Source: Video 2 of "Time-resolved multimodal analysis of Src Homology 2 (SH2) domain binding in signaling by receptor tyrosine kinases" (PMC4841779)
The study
The authors follow tyrosine phosphorylation and SH2 domain binding in human A431 cells, a carcinoma line that overexpresses the EGF receptor, using mass spectrometry, far-Western blots and live single-molecule imaging.

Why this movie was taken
To compare membrane-bound SH2 domains after two treatments that raise phosphotyrosine: EGF, which activates the receptor, and pervanadate (PV), a tyrosine phosphatase inhibitor. Left panel (label EGF): 25 ng/ml EGF. Right panel (label PV): 100 µM pervanadate. Both were recorded 40 min after addition. The spots are the isolated GRB2 SH2 domain fused to the photoactivatable fluorescent protein tdEOS, at the basal membrane; imaging is TIRF, probably in single-particle tracking mode (not stated in the caption). Greyscale, no scale bar. The printed clock runs from 0 to 35 sec over about 400 frames, roughly 0.1 s per frame; the caption says 0.1 Hz, which does not fit, while the methods give 10 Hz for such recordings.

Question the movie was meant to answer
How do GRB2 SH2 molecules move at the basal membrane under each treatment, and do the two differ?

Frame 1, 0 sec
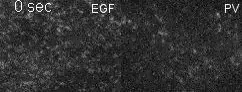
A tyrosine kinase and phosphatase network sets how many docking sites the A431 plasma membrane offers to GRB2. EGF dimerises EGFR, whose kinases phosphorylate each other's tails; the GRB2 SH2 domain binds the resulting phosphotyrosines, preferring pYxN motifs, as known from other work. Full-length GRB2 would use its SH3 domains to bring SOS to Ras, but this isolated SH2 domain only reports docking sites. Pervanadate instead oxidises the phosphatases' catalytic cysteine, so basal kinase activity can accumulate phosphotyrosine on many proteins, including EGFR and probably adhesion scaffolds. A free cytosolic SH2 domain diffuses too fast to form a sharp spot in about 0.1 s, so a spot mostly means a molecule held at the membrane, and its motion should reflect that of its partner.

At 40 min, both cells already hold SH2 domains at the basal membrane. The EGF cell carries many faint, crowded puncta spread widely, consistent with abundant docking sites; the pervanadate cell shows fewer, better separated spots over a darker background. Only a photoactivated subset is visible, so this difference may reflect expression or activation rather than site number. Single-pixel noise rivals the faintest spots, and one frame cannot reveal mobility or binding lifetime.

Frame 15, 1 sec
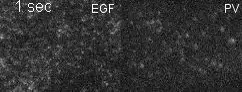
In both cells the SH2 domains are probably exchanging quickly while the phosphotyrosine landscape beneath them stays put, since docking sites should change little in one second at 40 min. In the pervanadate cell, most spots cannot be followed for more than a few tenths of a second. Two near the cell's outer right side last longer: one stays within a small area for roughly half a second and is then lost, while another appears above it and is still there at 1 sec. Brief holding fits a weak SH2–phosphotyrosine bond, but bleaching, tdEOS blinking or fast diffusion would also end a spot.

In the EGF cell, individual puncta flicker, yet signal mostly returns to the same places: averaged over the cell, the local pattern keeps more than half its strength about half a second later, against roughly an eighth under pervanadate. Locally dense phosphosites, probably clustered EGFR, would explain the steadier hold; in EGFR signalling elsewhere, clustering lets the GRB2 SH2 domain rebind and stay at the membrane far longer than one bond would (PMC7337045).

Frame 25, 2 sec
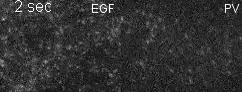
In the pervanadate cell, SH2 domains are held long enough to reveal both movement and repeated local binding. The bright molecule still present at 1 sec shifts slightly outward, stays nearly in place for about 0.2 s, then apparently continues to the edge of the field, where a fainter spot remains to 2 sec. If this is one molecule, its partner probably diffuses slowly within the membrane, though a free domain hopping between neighbouring sites would look similar. A second bright molecule, higher up, is held for about 0.2 s and then lost.

Two other small areas of this cell repeatedly show signal, one until just before 2 sec and the other still faintly at 2 sec, so refilling is not confined to EGF. Phosphorylated scaffolds could supply these sites. In the EGF cell, the same dense patches remain occupied while individual puncta flicker, consistent with exchange on stable receptor clusters, although blinking contributes. Half of its local pattern outlasts half a second, against about a sixth under pervanadate, so local refilling in the pervanadate cell is the exception.

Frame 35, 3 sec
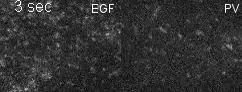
In the pervanadate cell, SH2 domains repeatedly load onto one elongated site on the side nearest the EGF panel, just inside the margin of the cell's footprint and roughly parallel to it. Signal there appears as a slanted line, breaks into spots, dims and returns along nearly the same line by 3 sec. A molecule gliding during one exposure could draw a single line, but recurrence favours several molecules sampling a fixed structure. A focal adhesion is a plausible guess, since adhesions often lie near the margin and FAK carries a known GRB2-binding phosphotyrosine that blocked phosphatases would help preserve; a membrane ruffle or fold is possible too. More isolated spots are also visible at 3 sec, probably by fluctuation in the fluorescent subset.

In the EGF cell, a site inside the upper dense patch fills and stays in place through the interval. A small patch below it peaks and dims, and a spot at the outer edge drops out for about 0.1 s and returns, as blinking or rapid rebinding on an EGFR cluster would give. About half of the EGF pattern outlasts half a second; under pervanadate about an eighth does.

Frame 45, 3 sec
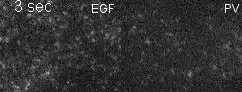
In the pervanadate cell, some docking sites now act as nearly fixed anchors for the SH2 domain. One in the lower middle of the cell recurs in almost the same place for most of this interval, roughly 0.8 s, and brightens at the end. A second, just beyond the lower end of the slanted site, holds position for about 0.8 s from just before 3 sec and is then lost, and the slanted signal itself fades soon after. Partners this still are probably held by a scaffold or the cytoskeleton, which fits the adhesion guess, although a clathrin-coated pit could also confine them. One slowly dissociating molecule or several rebinding in turn would look alike; the late brightening slightly favours a second arrival, but noise could produce it.

Near the outer side, signal shifts between neighbouring spots too fast to link. In the EGF cell, two sites can be followed despite the crowding: one on the lower dense patch, at its margin facing the sparse membrane, and the one inside the upper patch that filled in the last interval. Both keep signal in place throughout, as rebinding on trapped EGFR clusters would. Immobile binding is therefore visible under both treatments.

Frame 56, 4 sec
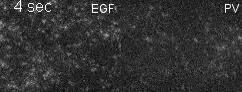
In the EGF cell, the SH2 domain keeps two small fixed sites filled, each continuing from the previous interval. At the margin of the lower dense patch, signal stays in nearly the same place for this whole interval, roughly 0.9 s, brightening to its peak and then dimming. Several SH2 domains overlapping on clustered EGFR could produce that rise and fall, though blinking or noise could too. The site inside the upper dense patch also stays filled while the puncta around it rearrange.

In the pervanadate cell, the lower-middle anchor loses its bright signal within about 0.1 s, through release or bleaching; nothing comparably bright replaces it there by 4 sec. Another site, toward the EGF panel, recurs with little displacement and is still occupied at 4 sec, and a broader outer area refills repeatedly. Scaffold-held phosphosites probably explain this recurrence. Fixed sites therefore occur under both treatments, but they make up more of the signal under EGF: about 60% of its local pattern remains half a second later, against about a quarter under pervanadate.

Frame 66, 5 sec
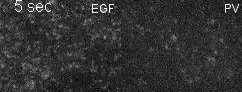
In the pervanadate cell, SH2 domains probably load again onto the slanted site whose signal had faded. A faint slanted signal returns about mid-interval, apparently in the same area, then gathers into spots around its lower part that remain until 5 sec. Return after a gap favours a lasting scaffold sampled by successive molecules, although blinking could also restore a bound one.

Near the outer side, one site holds signal almost in place for roughly 0.4 s, then becomes diffuse and is lost; a brighter neighbour lasts only about 0.1 s. Such unequal dwell times are expected if unbinding is random, so they need not mean different partners.

In the EGF cell, both dense patches stay occupied while the membrane just below the upper one remains sparse. Few phosphosites there could explain this, but so could membrane lifted from the glass, beyond TIRF reach.

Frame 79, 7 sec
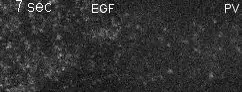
In the pervanadate cell, neighbouring docking sites near the outer side appear to take turns holding the SH2 domain. One site is occupied at 5 sec and soon after, then dims as a brighter molecule appears slightly closer to the cell's middle. Both positions then carry signal, before a compact spot marks roughly the first again and is lost well before 7 sec. Two nearby phosphosites sampled by several molecules would explain this, as would one molecule hopping between them. The spots around the slanted site persist for several tenths of a second, then fade, while a site in the lower part of the cell is occupied intermittently and holds signal at 7 sec.

In the EGF cell, the upper dense patch stays filled for the whole interval, about 1.1 s, although its puncta rearrange, so the cluster outlasts its visits. A few spots appear lower in the sparse membrane beneath it, so at least that portion probably lies within TIRF reach; scarce phosphosites now seem the likelier explanation there.

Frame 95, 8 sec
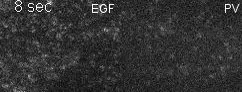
In the EGF cell, SH2 domains now mark a nearly fixed docking site that can be picked out from its neighbours, along the upper margin of the lower dense patch. Signal recurs there with almost no displacement for roughly the last 0.6 s and is still present at 8 sec, while other puncta around it rearrange. A slowly moving EGFR cluster with rapid rebinding could produce this, but so could one long-bound molecule. The upper dense patch also stays filled, and scattered spots again appear in the sparse membrane below it, supporting few phosphosites there rather than lifted membrane.

In the pervanadate cell, the bright lower outer spot is lost within about 0.2 s, through release or bleaching, and a bright molecule in the middle of the cell stays in place for only about 0.3 s. A site in the half facing the EGF cell is occupied early, goes dark, returns near the same place, then is lost by 8 sec. Just before 8 sec the slanted site near the margin loads again and is occupied at the end. Successive binding to lasting phosphosites probably explains these returns, although tdEOS blinking could too.

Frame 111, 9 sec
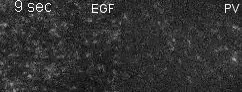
In the EGF cell, SH2 domains keep occupying two small docking areas within the lower dense patch, which strengthens the case for slow or trapped partners there. One, near the patch's middle, carries a compact cluster of signal from about 0.4 s into the interval until 9 sec. Its neighbour marks nearly the same spot at 8 sec and again at 9 sec, with dim gaps between. Rapid rebinding on clustered EGFR probably explains both, though blinking could produce the gaps. At the border of the upper patch, signal also holds its position for roughly the last 0.4 s.

In the pervanadate cell, one of its brightest molecules so far sits near the outer side. It holds the same place for about 0.35 s, goes dark for about 0.2 s, then flashes back at that place several times over the next 0.4 s. Returns to one point at similar brightness suit a blinking tdEOS on a molecule that stayed bound, though quick rebinding to a fixed site would look alike. Close to 9 sec another molecule appears clearly lower, probably a second arrival. Diffuse signal also re-forms near the slanted site, consistent with renewed loading. Longer holds therefore do occur under pervanadate, though most of its signal moves or is lost sooner.

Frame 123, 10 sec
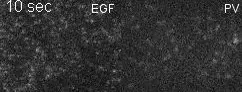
In the pervanadate cell, an SH2 domain now appears to be held by a partner that itself moves slowly. The bright lower molecule from 9 sec becomes diffuse and is lost within about 0.3 s. Higher along the outer side, a new signal then stays close to one position for about 0.6 s, creeping upward, and ends slightly higher at 10 sec. A slowly diffusing receptor would explain this, though rebinding to neighbouring sites could too. Closer to the cell's middle, a broad area refills in varying shapes, suggesting several partners or confined movement. The slanted site loads early, then empties.

In the EGF cell, a small site low in the sparse membrane recurs almost without displacement for at least the last 0.6 s and is bright at 10 sec. That membrane therefore lies within TIRF reach there and offers few but sometimes long-occupied sites, probably isolated EGFR clusters or one long-bound molecule.

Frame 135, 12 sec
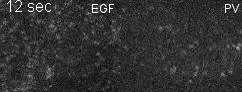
In the pervanadate cell, SH2 domains empty from one outer docking site and then settle for longer on another just below it. The bright signal from 10 sec is lost within about 0.2 s, too soon to tell whether its partner was really drifting. Few bright spots remain around mid-interval. Signal then appears near the outer edge and stays almost in place for about 0.6 s, brightening by 12 sec. A second site lower down also recurs over the last 0.4 s. Trapped or scaffold-held phosphoproteins probably explain such stillness, and the dim spell is probably chance variation in binding and in the fluorescent subset rather than dephosphorylation.

In the EGF cell, the margin of the lower dense patch facing the sparse membrane holds compact signal for roughly the last second, consistent with rebinding on clustered EGFR. By contrast, the isolated low site loses its signal within about 0.6 s, through release, bleaching or blinking. Near-immobile holding thus recurs under both treatments.

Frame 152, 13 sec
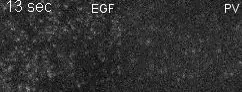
In the EGF cell, SH2 domains keep one docking site filled on the lower dense patch, at its margin facing the sparse membrane. Signal stays there almost without displacement through this interval, about 1.3 s, extending the holding seen in the previous one to more than 2 s. Its brightness and shape fluctuate throughout, so overlapping visits to a trapped EGFR cluster seem likelier than one bound molecule.

In the pervanadate cell, SH2 domains reload a site near the outer edge. The bright signal from 12 sec is lost within about 0.2 s, returns close by roughly 0.4 s later, stays for about half a second with slight shifts, then is lost by 13 sec. Successive binding to a lasting phosphosite probably explains this, though blinking could too. Slightly inward, signal wanders over a short distance before fading, consistent with a slow partner or neighbouring sites. Toward the EGF cell, another area brightens late and remains faintly occupied at 13 sec.

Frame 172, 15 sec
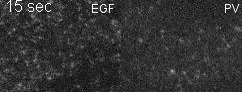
In the EGF cell, SH2 domains now leave the docking site on the lower patch's margin. Signal there lasts until just before 14 sec, ending a hold of about 3.5 s, then drops within about 0.2 s; only displaced puncta appear beside it afterwards. Its uneven brightness still favours overlapping visits to clustered EGFR, and their joint end could be chance, bleaching or the cluster itself leaving the TIRF field.

In the pervanadate cell, signal keeps returning at the outer edge over the last second or so, with short gaps and small shifts, brightens shortly before 15 sec, then becomes fainter and elongated. That is local holding too, but more interrupted than under EGF. Neighbouring scaffold-held phosphoproteins could explain it.

Toward the EGF cell, a site occupied at 13 sec refills after a gap; its signal then moves closer to that cell over about half a second and stays put for the last few tenths of a second. One molecule carried by a slow partner or hopping, or a second arriving nearby, would fit. A lower area refills before a bright spot appears beside it at 15 sec, too new to judge its dwell time.

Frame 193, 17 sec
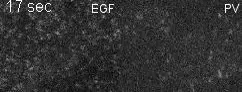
In the pervanadate cell, SH2 domains use neighbouring docking sites near the outer side for unequal times. One bright molecule is visible for only about 0.1 s at the edge. About 0.8 s later another appears further inward and is lost within roughly 0.3 s, while a faint site just below it stays occupied almost in place for some 0.6 s. That overlap shows two binding sites there rather than one molecule drifting down. Nearer the EGF cell, the bright spot from 15 sec stays put for about 0.4 s. Shortly before 17 sec a cluster of spots lights up around the slanted site near the margin, and another bright molecule settles low on the outer side and is still there at 17 sec. Repeated loading of the slanted site again points to a lasting scaffold.

In the EGF cell, the bottom of the lower dense patch keeps refilling. A small site high in the cell, outside the dense patches, keeps signal in place for about 1.5 s, as rebinding on a small trapped EGFR cluster would. Low in the sparse membrane, signal returns late and remains faintly at 17 sec, apparently in the area occupied near 10 sec, supporting a lasting site visited repeatedly.

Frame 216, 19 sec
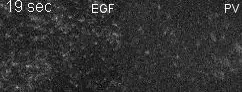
In the pervanadate cell, SH2 domains load strongly onto the slanted site near the margin just after 17 sec: signal lies along its length, gathers into one bright spot by about 17.5 sec, then is gone within about 0.2 s. Release of several molecules or bleaching could empty it. They also return repeatedly to a small area low on the outer side. The bright signal from 17 sec is lost within about 0.4 s, reappears slightly outward, shifts a little while fading, and a smaller spot marks the area again before only diffuse signal remains. Successive binding to neighbouring phosphosites or a slow partner would explain this. Higher along the edge, two sites are occupied together; the lower dims while the upper still holds signal, which ends as a broad patch around the lower one by 19 sec.

In the EGF cell, a faint site low in the sparse membrane, near the lower dense patch, recurs almost in place for over a second. The upper patch's margin nearest the pervanadate panel fills, and a site at the top of the lower patch begins to hold signal. Over half the EGF pattern outlasts half a second, against about a tenth under pervanadate, as expected if most EGF partners are trapped.

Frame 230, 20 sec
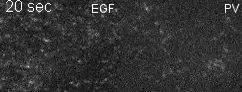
In the EGF cell, SH2 domains hold several docking sites for the whole interval of about a second, with different apparent partner mobility. At the top of the lower dense patch one site stays filled without displacement, and another lower in that patch brightens for the second half. Between the dense patches, a site near the cell's outer edge recurs almost in place, dimming in between, as expected for rebinding on a trapped EGFR cluster. Further inward, a brighter signal persists for most of the interval but creeps a short way down and inward. Its gradual, one-way shift suggests a slowly moving cluster, though domains rebinding at adjacent sites could mimic it.

In the pervanadate cell, a diffuse signal low in the cell becomes compact within about 0.2 s and is then lost. The low outer area later refills and broadens through 20 sec, probably with several molecules or one moving within a confined zone. Averaged over each cell, the treatments separate: about 60% of the EGF pattern is still in place half a second later, against less than 10% under pervanadate, so most pervanadate partners are probably mobile or briefly bound.

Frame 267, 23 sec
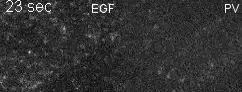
In the EGF cell, SH2 domains keep two nearby docking sites occupied for longer than most, and the two differ. One, at the top of the lower dense patch, stays filled from before 20 sec until about 22.5 sec with fluctuating signal, then becomes indistinct. A second, just above it, lights up in a single step at about 21.5 sec and stays fixed and compact to the end, about 1.9 s, varying in brightness without ever going dark. The overlap shows two sites rather than one drifting cluster. Isolated GRB2 bonds to EGFR last only about a tenth of a second, stretched to about two seconds in cells by rebinding among clustered phosphosites (PMC7337045). Overlapping visits suit the fluctuating site; the step and steady signal of the upper one suit a single molecule kept there by its cluster. The upper patch's margin nearest the pervanadate panel also fills from about 21 sec.

In the pervanadate cell, the broad low outer signal breaks up by 21 sec. A site in that area is then occupied, goes dark and returns about 1 s later, consistent with successive binding. Few bright molecules remain by 23 sec, perhaps through bleaching.

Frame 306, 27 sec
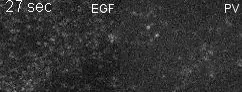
In the EGF cell, SH2 domains keep refilling one docking site for about as long as any seen so far. At the upper patch's margin nearest the pervanadate panel, signal occupies almost the same place from 23 to 27 sec, dimming mid-interval and brightening late. Recovery after dimming favours serial rebinding on a trapped EGFR cluster. By contrast, the compact spot above the lower patch stays fixed until about 24.5 sec and then disappears within about 0.1 s, after 3 s in place. A single-step end to match its single-step start suits one molecule released or bleached.

In the pervanadate cell, the low spots are lost early and visits become scattered. Near 25 and 26 sec, paired spots appear in the half facing the EGF cell. Two bright molecules sit nearby at 27 sec, displaced enough that new arrivals or movement are both possible. They show that visible domains are still being resupplied after the dim spell at 23 sec, by fresh photoactivation or exchange from the cytosol, although fewer spots are visible in both cells than at the start, as gradual bleaching would give. An outer area is also reoccupied by 27 sec.

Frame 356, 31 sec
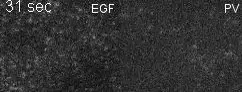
In the EGF cell, SH2 domains shift their occupancy between docking sites of the upper dense patch. The margin site nearest the pervanadate panel remains marked until about 29.5 sec, with dips, extending its recurrent signal to roughly 8 s, then becomes indistinct. A second site further inward keeps signal in nearly the same place to about 31 sec, dimming and brightening. Both are filled around 28 and 29 sec, so these are separate sites, probably trapped EGFR clusters refilled by rebinding. Between the dense patches another site lights up near 30 sec and holds to the end, and two sites in the lower patch stay put from about 30 to 31 sec, then are lost.

In the pervanadate cell, signal lingers with small shifts around the bright pair until about 28 sec, then is lost. Lower down, one site stays occupied almost without displacement for about 1.3 s around 28 sec and, after a short gap, again for over a second around 29–30 sec, so a few sites under pervanadate also hold for long. Most other bright spots do not keep their position. Over this interval about 60% of the EGF pattern outlasts half a second, against under a fifth under pervanadate.

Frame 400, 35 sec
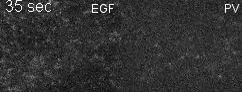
In the EGF cell, SH2 domains keep refilling several lasting docking areas up to the end, while individual visits within them come and go. Between the dense patches, one small site recurs almost in place from just before 32 sec to about 33 sec and ends abruptly. A second, higher up, is already filled as the interval opens, nearly doubles in brightness around 33 sec, then fades and is lost by about 34 sec, after some 3.5 s in place. The doubling suggests a second SH2 domain joining the first on one EGFR cluster. Two broad parts of the lower patch hold fluctuating signal from about 33 to 35 sec, and the upper patch's margin nearest the pervanadate panel is reoccupied, dimming before it refills.

In the pervanadate cell, one low site shows signal in nearly the same place at 32 and 33 sec, then is lost. Near the outer edge, signal keeps returning at shifted positions, so neighbouring sites or moving partners are equally possible.

Motion separates the two cells to the end: about half the EGF pattern is still in place half a second later, against about an eighth under pervanadate. With one cell per treatment, this still needs tracks from many cells.

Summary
Tyrosine kinases and phosphatases set how many phosphotyrosine docking sites the A431 basal membrane offers, and the GRB2 SH2 domain reports those it can bind. EGF raises sites by activating EGFR; pervanadate does so by blocking phosphatases. At 40 min both cells were already loaded, and exchange rather than a new response dominated the 35 s.

Under EGF, SH2 domains kept refilling two dense patches (0, 4, 19 and 35 sec) while individual puncta flickered. Some sites stayed filled for seconds: one from about 10 to 13.7 sec, one from 21.5 to 24.5 sec that began and ended in single steps, and one recurrently from 21 to 29.5 sec. Rebinding on clustered EGFR probably explains this; in EGFR signalling elsewhere it stretches GRB2 SH2 dwell from about 0.1 s to about 2 s (PMC7337045).

Under pervanadate, visible spots were fewer, and most left their place within a few tenths of a second. A minority held for about a second (3–4, 9, and 27–30 sec), and a slanted site just inside the cell margin reloaded near 3, 5, 8–10 and most strongly 17 sec. Spots declined by roughly a third in both cells, as bleaching would give.

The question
The movie shows that the SH2 domains move differently in these two cells. Under EGF, bound signal stays in place and hardly spreads; apart from the standing pattern it takes about 0.9 s to halve. Under pervanadate it halves in about 0.2 s and broadens as it fades, as expected if many partners diffuse in the membrane as well as releasing quickly. This holds in every interval. It also holds in the EGF cell's sparse membrane, so crowding alone does not explain it. The overlap is real: fixed sites occur under pervanadate (3–4, 27–30 sec) and slow shifts under EGF (19–20 sec). Bleaching and blinking shorten holds in both, and illumination settings are not known. With one cell per treatment and no scale bar, the generality and absolute diffusion rates still need tracks from many cells.

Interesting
1. EGF's docking sites are nearly immobile, pervanadate's mostly not. EGF may gather receptors into clusters or clathrin-coated pits, where immobile EGFR is known to aggregate (PMC4648588), while pervanadate phosphorylates scattered, mobile proteins. I am fairly sure of the difference in these cells, not of its cause. Co-image EGFR and clathrin, and compare a phosphotyrosine-binding-dead SH2 mutant.

2. Under pervanadate, an elongated site near the cell margin reloads along a similar line (3, 5, 8–10, 17 sec). It could be a focal adhesion carrying phosphorylated FAK, or a membrane fold. I am moderately sure that the site recurs, but have low confidence in its identity. Co-image paxillin and test whether FAK inhibition removes it.

3. The EGF cell's sparse membrane below its upper patch carries about half the spot density of the dense patches, yet its spots stay in place as long as those elsewhere (10, 17 sec). Active receptors may be fewer there but of the same kind, or membrane height may vary. I am fairly sure of the pattern, less of the cause. Image a membrane marker and labelled EGFR in the same cell, then stain for phospho-EGFR.

